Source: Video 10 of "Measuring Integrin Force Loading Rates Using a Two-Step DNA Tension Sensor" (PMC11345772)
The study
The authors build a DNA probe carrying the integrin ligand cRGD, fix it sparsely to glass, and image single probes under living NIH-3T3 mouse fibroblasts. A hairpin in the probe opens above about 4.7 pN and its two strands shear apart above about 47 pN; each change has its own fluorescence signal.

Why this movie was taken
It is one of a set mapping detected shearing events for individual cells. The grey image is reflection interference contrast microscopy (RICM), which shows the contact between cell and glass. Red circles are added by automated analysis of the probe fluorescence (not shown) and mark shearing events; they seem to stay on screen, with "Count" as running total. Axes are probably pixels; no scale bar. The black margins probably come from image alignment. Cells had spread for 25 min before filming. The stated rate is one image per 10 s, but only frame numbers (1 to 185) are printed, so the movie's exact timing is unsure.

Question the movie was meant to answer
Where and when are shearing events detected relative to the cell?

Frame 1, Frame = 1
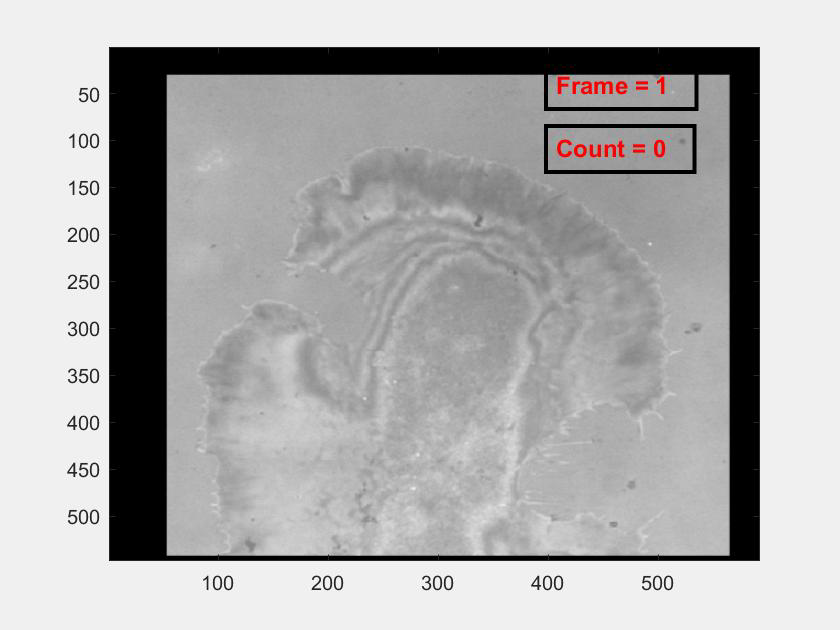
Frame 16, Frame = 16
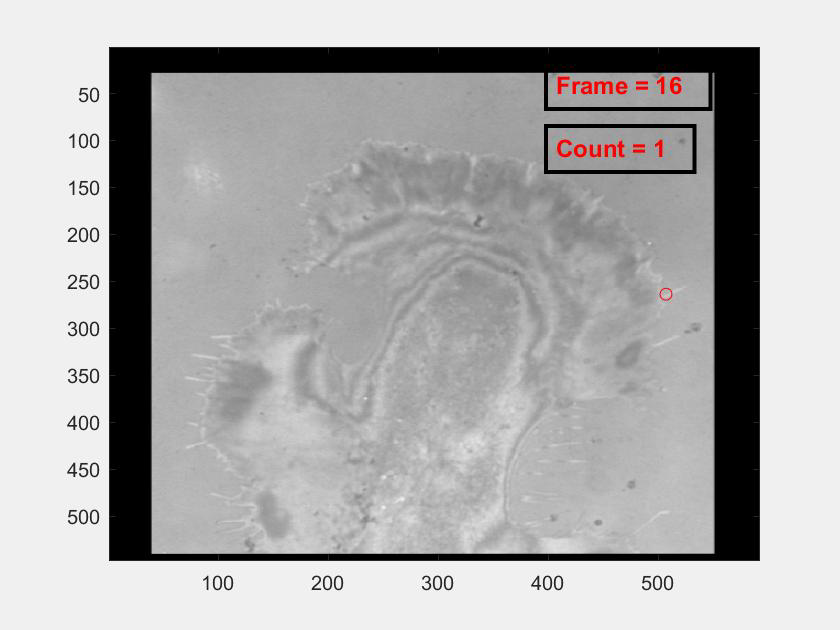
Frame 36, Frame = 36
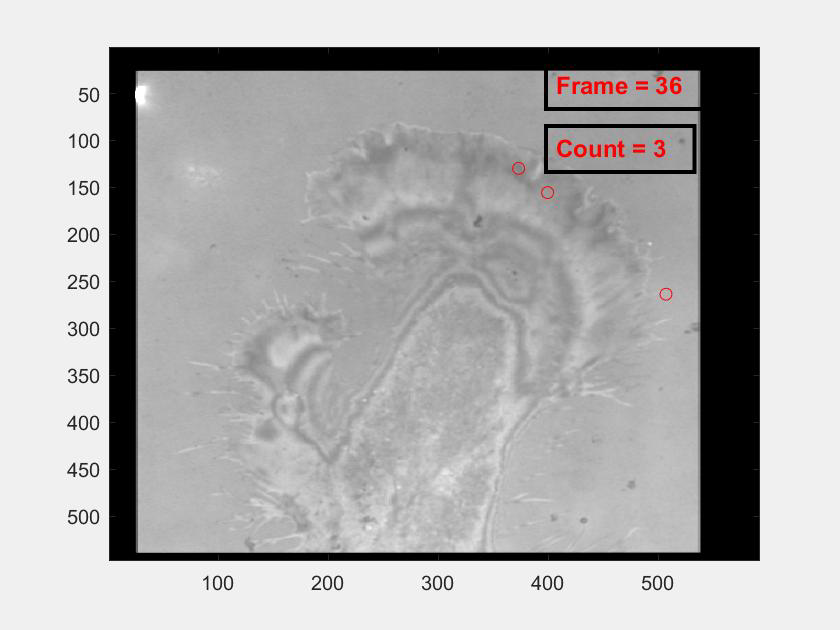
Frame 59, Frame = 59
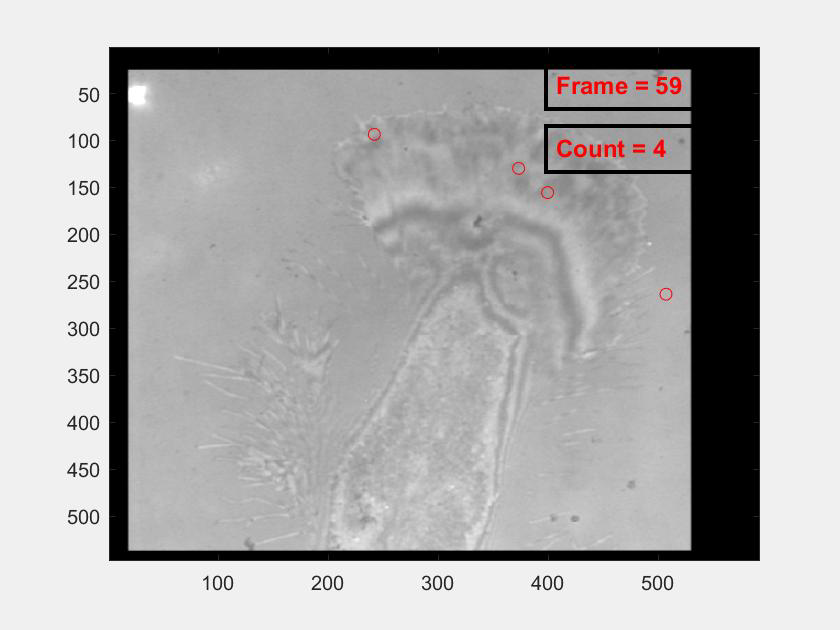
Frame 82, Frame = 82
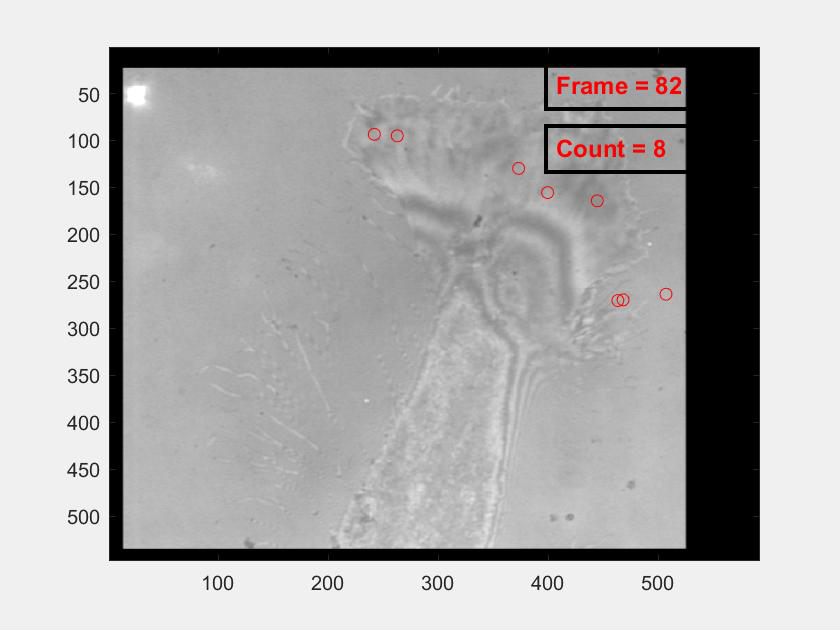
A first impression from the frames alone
A whole lobe is withdrawn without a single marked shearing event. Seen: the second lobe shrinks to a brush of fibres by about frame 59, with no marked site beneath it, while the fan gains four events over the same period. Known: fibres behind a withdrawing edge are usually held by integrin adhesions. Inference: these adhesions may let go below about 47 pN, load through short-lived bonds, or use ligands other than the probe. If so, peak integrin force follows the protrusive state of a region more than visible pulling. Sparse probes could produce the same absence by chance.

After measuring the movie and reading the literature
An empty retracting lobe: too few events
One lobe of one fibroblast pulls back without any recorded strong integrin pull, but only four such records were made elsewhere in the cell's fan in that time, so an empty lobe is expected by chance about one time in five, and a retracting tip in another cell of the study recorded seven.

What cannot be tested comes first: the fluorescence of this cell is not shown, so the number of usable probes, the opening events and the adhesions under the lobe are unknown. The cause of the silence is therefore untested.

What is seen: the cell of Video 10 has a large fan at the top and right and a second lobe at the left. Between frame 1 and about frame 60 the lobe collapses to a brush of fibres, with no shearing event marked in it, while the fan gains four, at frames 16, 18, 35 and 48. The first reader's description is correct, for one lobe in one cell.

The inference is weaker. I outlined both regions by hand. Over frames 1-64 the lobe held 34% of the contact area-time, or 30% of the edge-time, so about two events would be expected in it if both regions were alike. None has a probability of about 0.2, and the lobe's rate could be up to three times the fan's. Eight or nine fan events would have been needed before an empty lobe meant much.

The contrast of advancing with withdrawing regions is also not clean. The first fan event sits at a margin that is itself pulling back, and two later ones lie among retraction fibres on the same side: 3 of 12 events in this cell.

The one comparable withdrawal in the movies opened is in cell 5 (Video 7). Its right tip withdraws during the first 40 frames, and 7 of the first 19 events fall there, about three times the rate of the rest of the rim. The region was chosen after seeing the events, and three of the seven come just before the tip visibly thins, so the excess is soft. Still, the other four appear as it withdraws, which defeats a general rule that withdrawal is free of high-force events. Against my reading: if all lobes behaved like that tip, an empty lobe in cell 10 would be unlikely (P 0.02-0.03), so lobes may differ.

Other reasons for silence are known. Probes opened or sheared before filming cannot be counted, the strict filter discards some true events, and only 3.6% of opened probes are scored as sheared. A blind patch of the field is unlikely, since the left gave events in cells 1 and 3.

The paper reports peripheral shearing but no contrast between withdrawing and advancing regions; my searches found none either. The empty lobe is real as an image and ordinary as a count. That this lobe let go at low force is an inference I put at 6%.

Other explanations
1. The lobe's bonds truly let go below 47 pN, or through short-lived bonds or other ligands (the reader's reading). Not excluded for this 1 lobe, not required by it; a general rule that withdrawal is free of shearing is contradicted by 1 of 1 comparable cells. About 6%.
2. Usable probes already spent under the lobe. Cells spread 25 min before filming and opened or sheared probes are visible at t=0 in cell 1. Plausible, untested here; may act together with chance.
3. Analysis losses (transitions within one 10-s frame, bleaching, blinking), stated by the authors. They would have to act more on the lobe than the fan; no evidence.
4. Detection blind spot at the left of the field. Unlikely: left or lower-left positions gave events in cells 1 and 3. Uneven probe density in this particular field is not excluded.
5. Registration error. Unlikely: flecks hold position by eye; not measured.

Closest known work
Nearest opened: PMC11345772 (source): same movie, peripheral shearing and strict filter; no comparison of withdrawing and advancing regions.
PMC11005741 (opened in part): mouse embryonic fibroblasts on 12, 56 and 198 pN tethers; rupture traces at 56 and 198 pN lie along the cell boundary. Same cyclic RGD and peripheral rupture; differs in ensemble signal, and the passages read do not separate withdrawing from advancing edges.
PMC10977658 (searched inside, no match for retract, edge, periphery, protru): single-molecule loading rate by overstretching.
PMC5109487 (not opened; abstract): integrins outside focal adhesions transmit tension.
No report of shearing-free lobe withdrawal was found in these abstract-level searches. What is left as new: nothing supported.

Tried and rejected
Automatic RICM segmentation was patchy and was replaced by hand polygons, so areas are approximate. A field-wide blind spot was considered and judged unlikely. Automatic circle detection splits or merges circles and picks up letters, so the on-screen Count was used for totals and some cell-5 times are 'first seen by' frames. Opening events cannot be compared for cell 10: Video 3 covers only the cell of Video 1. One call failed on a syntax error.

